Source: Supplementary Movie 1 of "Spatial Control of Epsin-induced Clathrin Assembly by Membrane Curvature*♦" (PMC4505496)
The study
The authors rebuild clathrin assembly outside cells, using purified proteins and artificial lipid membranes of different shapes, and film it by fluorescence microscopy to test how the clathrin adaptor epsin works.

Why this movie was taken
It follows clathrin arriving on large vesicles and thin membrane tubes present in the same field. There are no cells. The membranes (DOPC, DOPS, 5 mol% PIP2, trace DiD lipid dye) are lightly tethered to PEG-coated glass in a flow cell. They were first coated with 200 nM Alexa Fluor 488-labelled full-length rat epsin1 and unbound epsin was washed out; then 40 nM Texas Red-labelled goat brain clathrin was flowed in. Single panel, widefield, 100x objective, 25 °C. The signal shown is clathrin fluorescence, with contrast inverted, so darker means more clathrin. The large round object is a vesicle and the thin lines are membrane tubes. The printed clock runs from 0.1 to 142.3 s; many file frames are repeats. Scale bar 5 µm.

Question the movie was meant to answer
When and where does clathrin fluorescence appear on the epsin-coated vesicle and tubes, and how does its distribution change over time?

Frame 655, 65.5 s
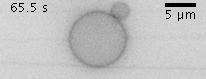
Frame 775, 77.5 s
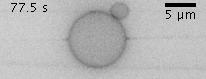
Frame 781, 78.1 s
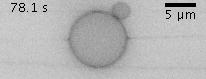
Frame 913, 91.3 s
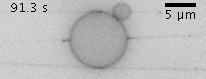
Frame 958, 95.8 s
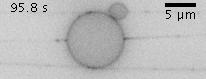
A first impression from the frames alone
Clathrin tapers outward from the necks on connected tubes but stays scattered as beads along the neighbouring tube. Frames: the equatorial tubes darken first at the necks and end as lines that taper outward. The lower tube, with no visible neck, fills with scattered beads and dashes and no clear taper. Established: curvature alone should act equally along a uniform cylinder. Inference: the taper needs another ingredient. Candidates are supply of epsin, PIP2 or bound clathrin from the vesicle reservoir, coat growth outward from a neck nucleus, a change of tube radius near the neck, or flow pile-up. A boundary-started assembly would differ from simple curvature sensing.

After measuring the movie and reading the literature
Clathrin spots drift inward and crowd at necks
On the two membrane tubes joined to one large vesicle, clathrin becomes densest near the junction, and every spot that could be followed for 8 seconds or more moved toward the vesicle (14 of 14), which points to inward crowding at least as much as outward growth; why they move is untested.

No second vesicle, membrane channel, epsin channel or stop-flow run is available, so cause cannot be tested. What follows concerns one vesicle, its two tubes and one bystander tube.

The taper is real on both connected tubes. Late in the movie the right tube is 2.2 times and the left 13 times brighter near the neck than about 9 µm out. Tube width is constant and the early signal beyond 8 pixels was flat, so focus is not responsible. The lower tube shows no fall away from the vesicle. But the contrast with 'beads' fails: after removing the trend, connected tubes are as beaded as the lower one.

The stills hid the direction of travel. Automatic linking without any direction assumed found 14 tracks of at least 8 s, seven per side, and all moved toward the vesicle; a stricter threshold left 10 of 11, one still. The longest hand track covers 6.8 µm and slows from 0.30 to 0.05 µm/s. Some evidence is weaker or contrary: the first bright spot on the left moved outward before returning, one hand track stalled, and window-by-window correlation barely exceeds its empty-movie noise. On the lower tube both halves move together with the pump and swing back, though few spots could be linked there. One-way drag thus cannot be the only cause on the connected tubes.

I read the taper as partly an inward crowding: foci arrive, slow and pack at the neck, on top of local binding. A rough balance shows travel is large enough early, but it overshoots late on the right and undershoots once on the left. The right-hand contrast also falls late as the outer tube fills. Neck seeding is a real contributor, as the first dark spots appear at or near the necks. The vesicle shrinks about 4% and re-expands meanwhile, but thin tubes would supply only about a third of that area, so this driver is a guess.

The first reader was right that uniform curvature alone is insufficient, and listed flow pile-up among candidates; outward growth as the main story is not supported.

The paper reports one-dimensional movement, flow-driven motion and merging. Fig. 2 shows clathrin at necks; Fig. 5G shows slowing drift without a vesicle. Fig. 3G shows a connected tube with evenly spaced clathrin and no taper, so the pattern is not general. Endophilin is known to nucleate at tube bases. What remains new is modest: two-sided inward travel toward one vesicle.

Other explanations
1. Neck seed growing outward: FOR, first dark spots lie at or near the necks (~73-81 s) and the dense edge advances outward; AGAINST, 14/14 tracked foci move inward. Contributor 0.4; sole cause 0.15.
2. Epsin or PIP2 supply from the vesicle: early clathrin flat beyond 8 px; no epsin channel, untested. 0.2.
3. Wider tube near the neck developing later: untested, sub-resolution. 0.2.
4. One-way flow drag: AGAINST as sole cause, since sides move oppositely; pulsed pumping rectified by jamming stays possible. 0.25.
5. Mutual merging of coats (paper Fig. 5C): explains closing gaps, less easily 7 µm of travel. 0.3.
6. Slow relaxation of a tube after flow: paper Fig. 5G and Movie 3 show decelerating drift without any vesicle in view; here it would have to run from both sides toward the vesicle. 0.25.
7. Focus, glow or alignment artefact: <0.05 for the taper, about 0.05 for motion.
Rivals overlap; figures do not sum to one.

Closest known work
PMC4505496 (source, opened): nearest. Same: clathrin foci move along tubes, drift, merge, sit at necks. Left as new: in this one field the foci on both connected tubes move toward the vesicle and a taper develops.
PMC5576516 (opened, passages): endophilin A2 nucleates at the tube base on nanotubes from giant vesicles. Same: assembly starting at the neck; differs: other protein, no inward-moving foci in the passages read.
PMC4346611 (opened, passages): clathrin/AP180 on a vesicle and its pulled tube; no taper in the passages read.
PMC6334941, PMC3211838, PMC3879231: search abstracts only, not opened.

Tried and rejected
Small-vesicle radius control: no valid fits. Top tube: scale-bar text overlaps. Windowed correlation: null windows as large as most signal windows, so downgraded. Linker on lower tube: 0 and 4 tracks, too few. Focus and fixed-profile explanations rejected. Nine literature searches found no report of inward clathrin transport; open-access titles and abstracts only.

